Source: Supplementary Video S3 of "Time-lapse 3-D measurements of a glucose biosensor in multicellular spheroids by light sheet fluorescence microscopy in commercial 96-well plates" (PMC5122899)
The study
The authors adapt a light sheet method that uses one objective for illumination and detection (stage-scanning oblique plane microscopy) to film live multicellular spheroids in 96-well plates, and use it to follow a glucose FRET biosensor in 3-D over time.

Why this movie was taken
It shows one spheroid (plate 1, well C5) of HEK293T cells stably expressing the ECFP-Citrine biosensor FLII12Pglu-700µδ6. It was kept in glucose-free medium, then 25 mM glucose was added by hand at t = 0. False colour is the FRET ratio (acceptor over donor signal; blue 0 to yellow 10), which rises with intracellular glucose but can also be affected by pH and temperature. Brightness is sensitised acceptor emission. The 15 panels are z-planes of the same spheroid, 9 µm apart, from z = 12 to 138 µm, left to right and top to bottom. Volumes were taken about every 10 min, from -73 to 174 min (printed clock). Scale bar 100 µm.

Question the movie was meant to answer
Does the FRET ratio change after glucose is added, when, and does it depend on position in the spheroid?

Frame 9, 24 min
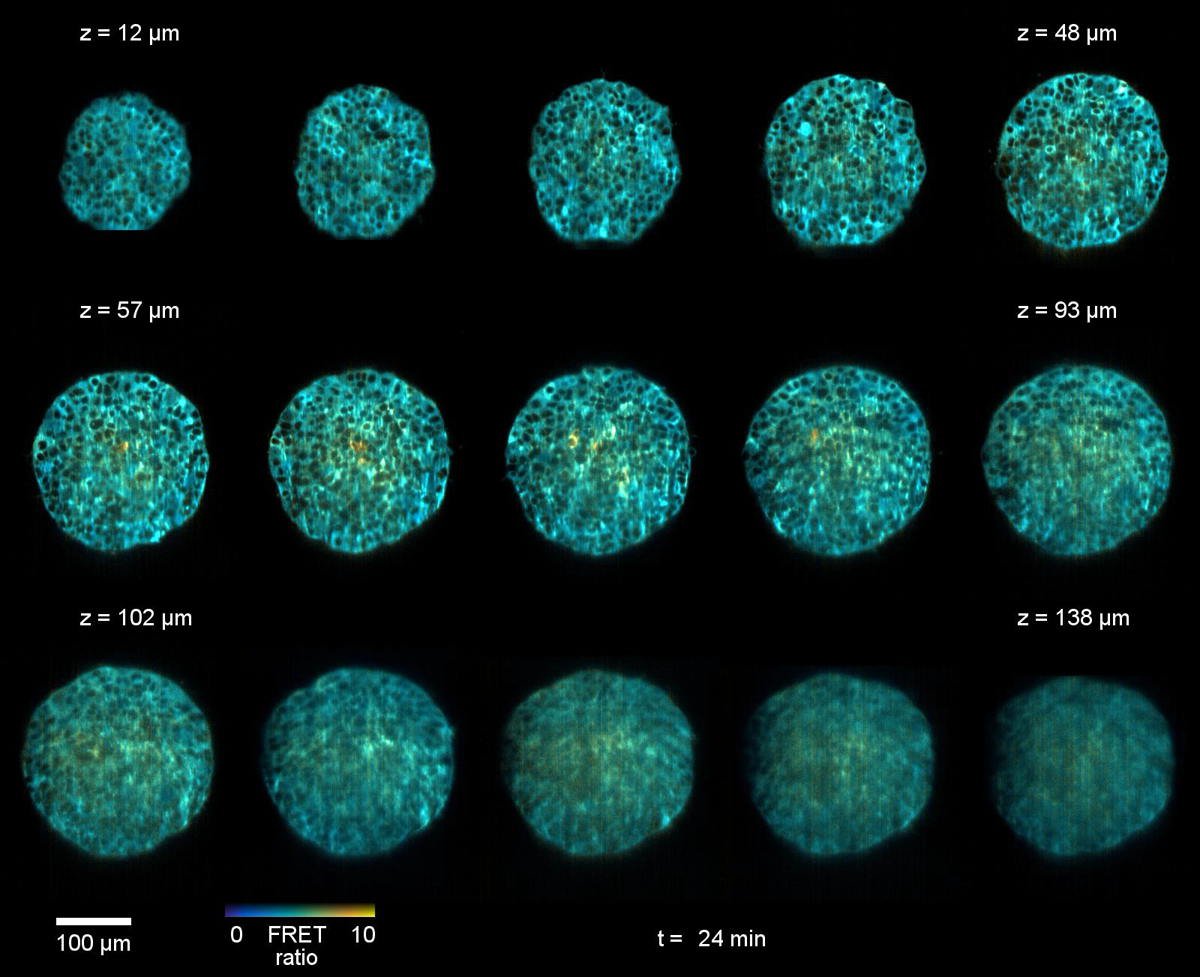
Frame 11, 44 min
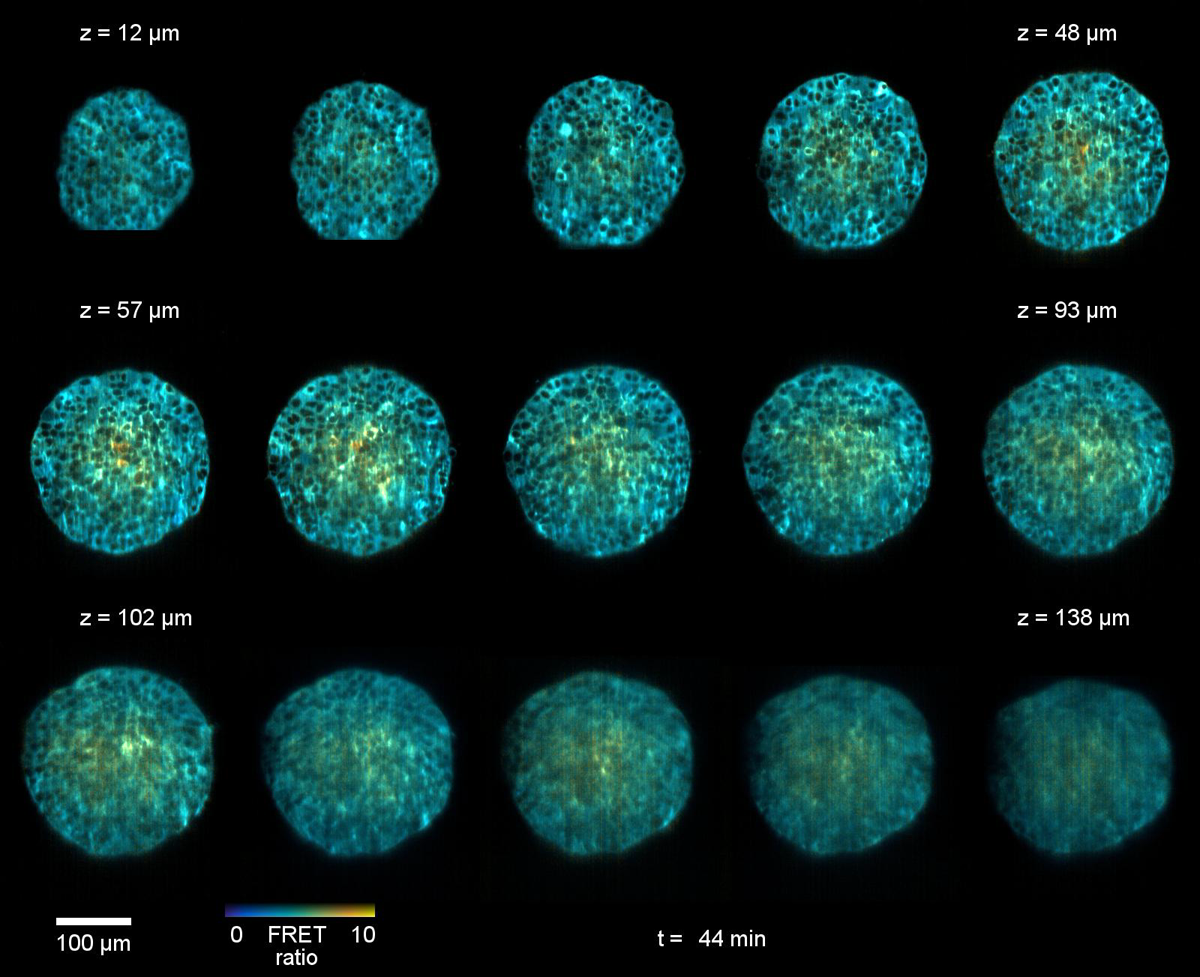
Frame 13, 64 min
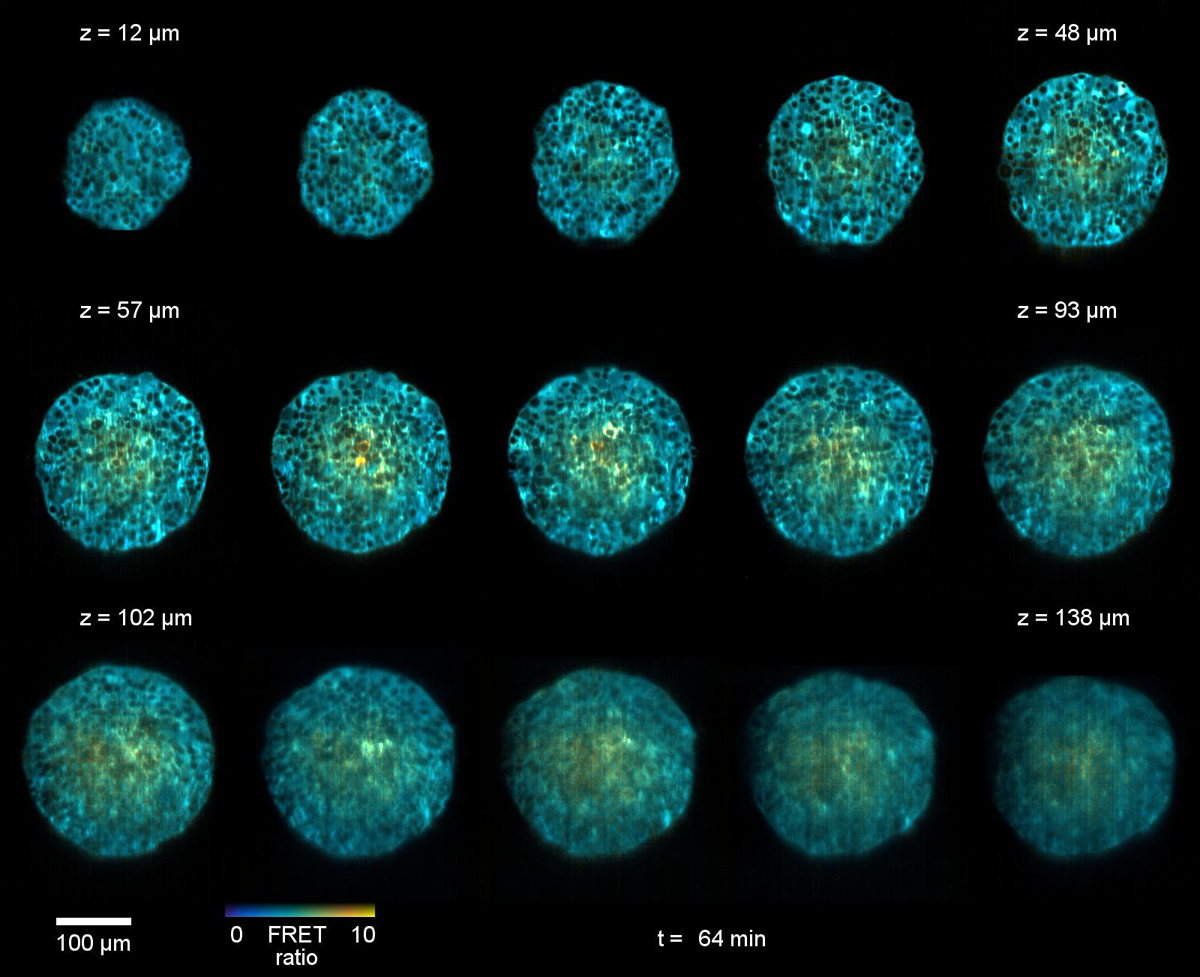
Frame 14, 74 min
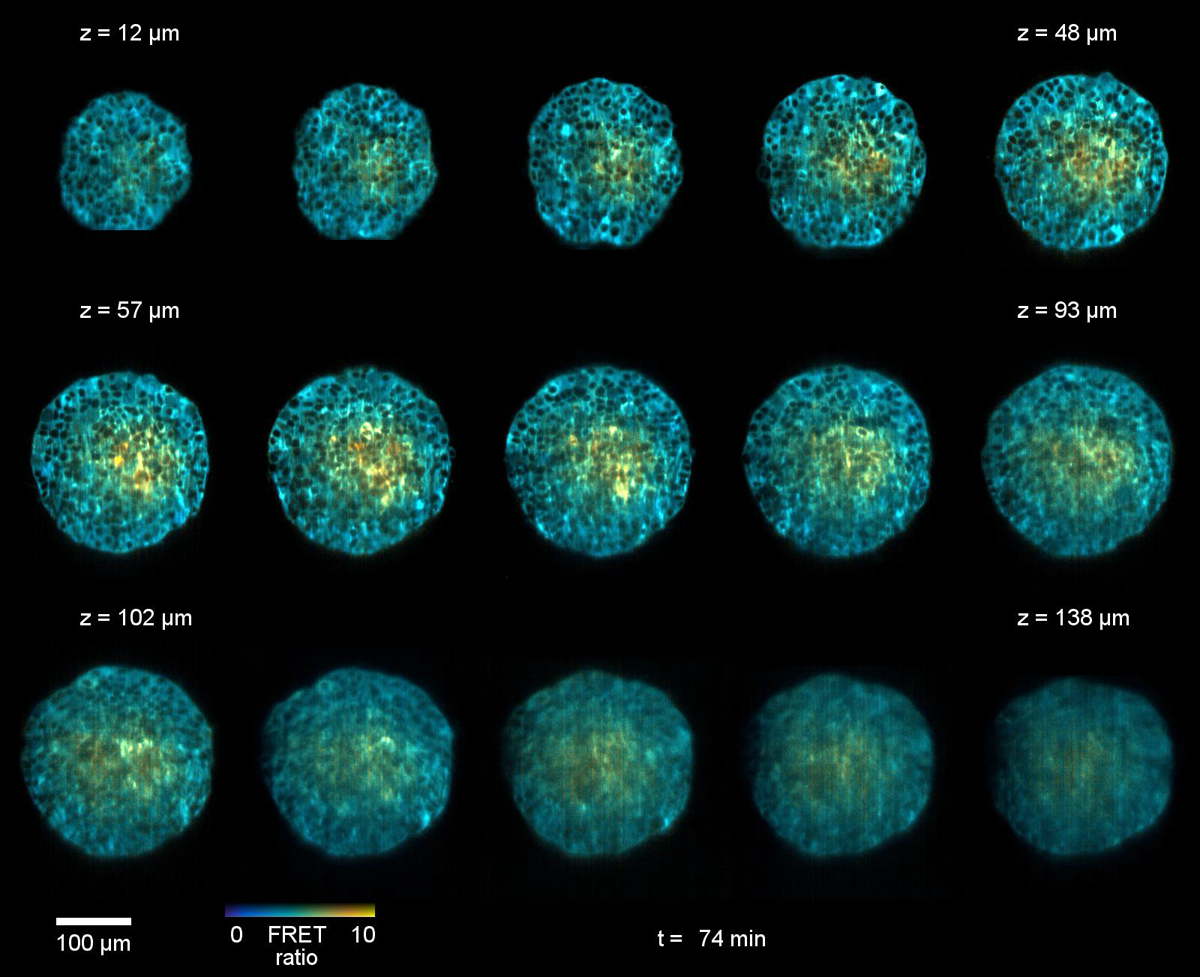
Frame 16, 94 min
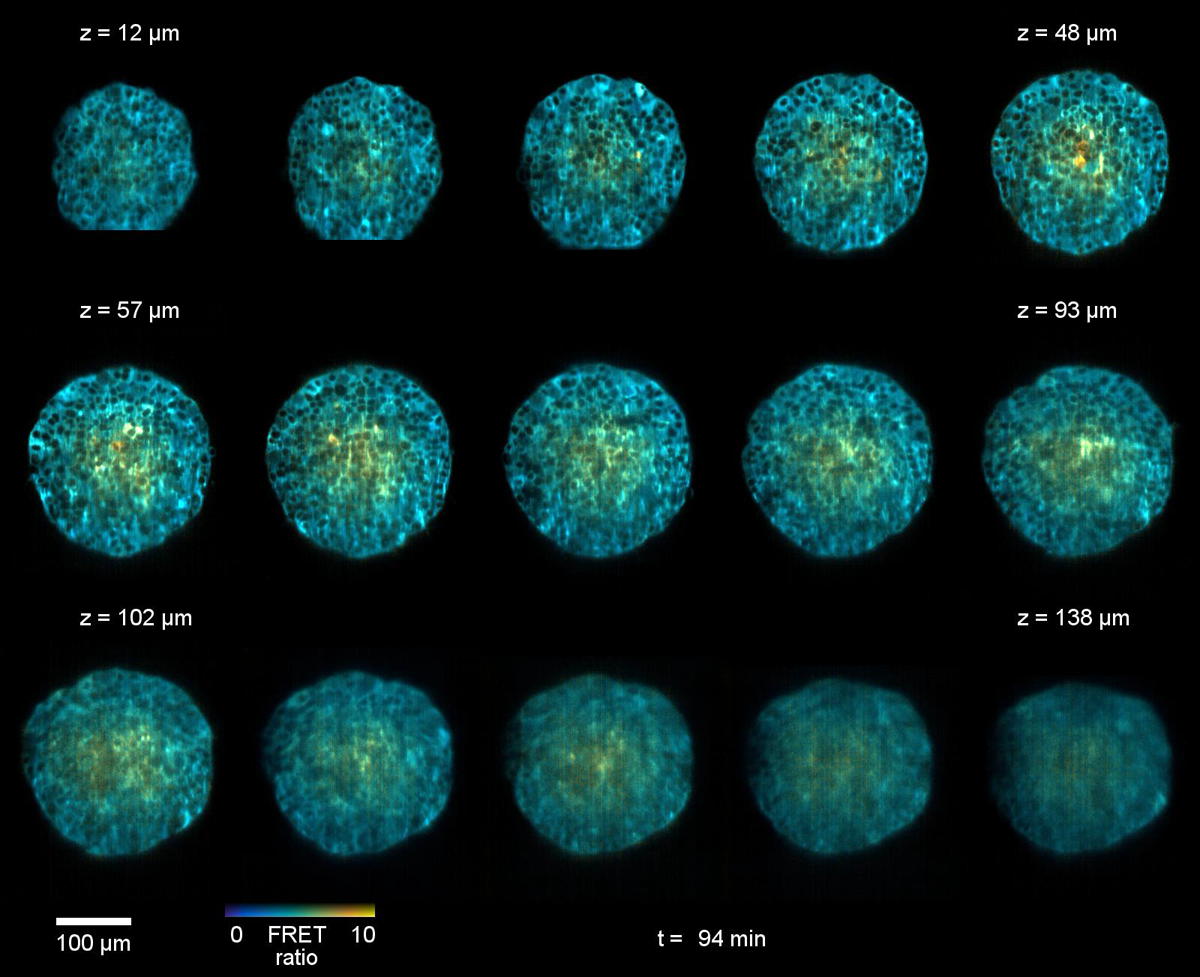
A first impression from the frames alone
Fed inner cells settle at a higher free-glucose signal than rim cells, opposite to a supply limit. Frames: the baseline is nearly even from rim to core. From 24 min the core exceeds the rim (about 5.4 to 5.8 against 4.75, later 4.1), and this persists to 174 min while the ball drifts along z. Established: cytosolic glucose reflects transporter entry against hexokinase removal, and a diffusion-limited core should read lower. Inference: inner cells may phosphorylate glucose more slowly, for example through less ATP demand, lower proliferation or hexokinase inhibition by glucose-6-phosphate, or they may transport it faster. This would be a spatial metabolic phenotype in a small spheroid with no visible necrotic core. Vertical streaks inside the raised zone mean that wavelength-dependent scattering or weak donor signal could inflate it; pH is not reported.

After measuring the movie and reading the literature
Fed spheroid cores show higher glucose-sensor signal
After glucose is added to starved balls of human cells, cells deep inside settle at a higher glucose-sensor reading than cells near the surface (4 of 4 balls in one plate); this is real, but the source paper already reports and plots it, and says an internal pH difference could cause it.

Three things should come first. The finding is already in the source paper. Its cause cannot be settled with these movies, because no glucose-insensitive sensor, pH map or stain was made. And the one test available for slower glucose use inside did not support it.

What is seen is solid. Starved HEK293T spheroids read almost evenly, with the core slightly lower. With 25 mM glucose all depths rise together for about 14 minutes and then part. In well C5 the rim peaks near 4.9 and drifts to 4.3 by 174 min, while cells more than 70 µm in reach 5.8 by 34 min and end at 5.6. In 4 of 4 glucose-added wells the outer 20 µm keeps 34-45% of its peak rise above the starving controls, and the core 77-96%. The gradient is therefore as much a partial fall at the rim as a sustained rise inside.

It is mainly not optical. A core excess is present at 174 min in 8 of 8 wells with glucose and no inhibitor, in 0 of 4 without glucose, and is lost in 4 of 4 given phloretin, all on one plate. In C5 the ratio at matched distance from the surface does not grow with imaging depth; it falls somewhat, and one side is slightly higher, so the pattern is not perfectly concentric.

The interpretation is partly supported. The pattern does oppose a supply limit, and the authors show a glucose analogue filling the interior in about five minutes. Higher free glucose inside is the likeliest reading but an inference. Glucose-driven pH would need the same ingredients; the expected acid effect on the acceptor runs the wrong way, though only by general knowledge.

Slower phosphorylation goes beyond the data. After phloretin the core falls later in 3 of 4 wells, but it also begins to fall later (19-25 min against 5-9 min), as slow drug entry would give. Fall times between matched levels have no consistent order, and the smallest well shows no difference.

The paper describes the uniform rise, the surface overshoot and the higher inner plateau. It plots them by time and distance in Figure 6, shows them in Figures 3, 4 and 5, gives the dose response in Figures 7 and 8, and repeats them in Supplementary Figures S5 to S7. Its Discussion offers transporters or pH and asks for the control sensor that the first reader wants. The nearest other paper opened, on an AMPK sensor, saw a core-biased response to phenformin, not glucose.

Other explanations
1. Glucose-dependent pH gradient acting on ECFP/Citrine (about 30%). For: the authors name it; glucose lowers interstitial pH in solid tumours, and pH falls away from vessels (PMC2075944). Against: acid quenching of the acceptor would be expected to lower acceptor/donor (established knowledge, not measured here). A FRET control construct gave uniform donor lifetime in three ~250 µm spheroids (PMC5017477), but with another donor and a lifetime readout, so this transfers weakly. Not testable from these movies.
2. ATP or another metabolite acting on ECFP (about 7%). ATP alters YFP/CFP ratio in CFP-YFP constructs (PMC2974648). Untested here.
3. Wavelength-dependent scattering or weak donor signal as main cause (under 5%). Against: absent in C5 before glucose and in 4 of 4 zero-glucose wells of similar size, removed by phloretin in 4 of 4, no rise with z at matched distance in C5. It may add the vertical streaks.
4. Temperature step from opening the door (under 2%): small transient in controls, not hours long.
5. Extracellular supply limit (under 2%): predicts the opposite sign.
6. Colour scale, drift or focus (under 2%): the authors' unmerged ratio map and 3-D distance plots show the same.

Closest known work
PMC5122899 (opened; the source): same finding, same movie, quantified and discussed. What is left as new is only the unproposed cause, slower phosphorylation, which is not supported here.
PMC5017477 (opened, passages): AMPK sensor in spheroids, stronger response to phenformin in the core, metabolite gradients suggested; not glucose.
PMC2075944 (opened, passages): glucose lowers interstitial pH in tumours, extracellular; bears on the pH rival.
PMC8458979 (opened, passages): same sensor in HEK293 cells with hexokinase-II inhibition as a protocol; no depth.
PMC2974648 (opened, passages): ATP affects CFP-based ratios; bears on a rival.
PMC3494685 (opened, passages): CFP donor sensitive to temperature; no glucose.
PMC12680133 (opened; no match for glucose or biosensor).
PMC8803859 (not opened; listing only): glucose diffusion and consumption around colorectal spheroids.

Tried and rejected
Optical path instead of surface distance: no rise with z at matched distance in C5. Dim signal: core brightness stable as ratio rises. Slower removal inside: half-times after phloretin were 10-20 min at the rim and 40-60 min in the core in 3 of 4 wells, but 20 and 20 in C7; slopes from 4 to 24 min were steeper inside in C7, shallower in E7 and F8, mixed in D8; delayed start in 3 of 4 wells and 0.9-to-0.4 times of 11-63 min with no consistent order. The rim never reaches the core's starting level, so a true matched test is impossible. Size as driver: r = 0.66 over 8 fed wells, too few, and F8 (282 µm) exceeds larger wells.
Colour bar: the first check on the S4 bar failed (constant 6.44). Redone, sampled bar positions read 0 to 0.4 too high, with one worst pixel off by 2.7; so S4 values carry a small upward bias that does not reverse any gradient. Searches 18-20, 23-26, 30 and 32 found no independent report of higher free glucose in spheroid cores.

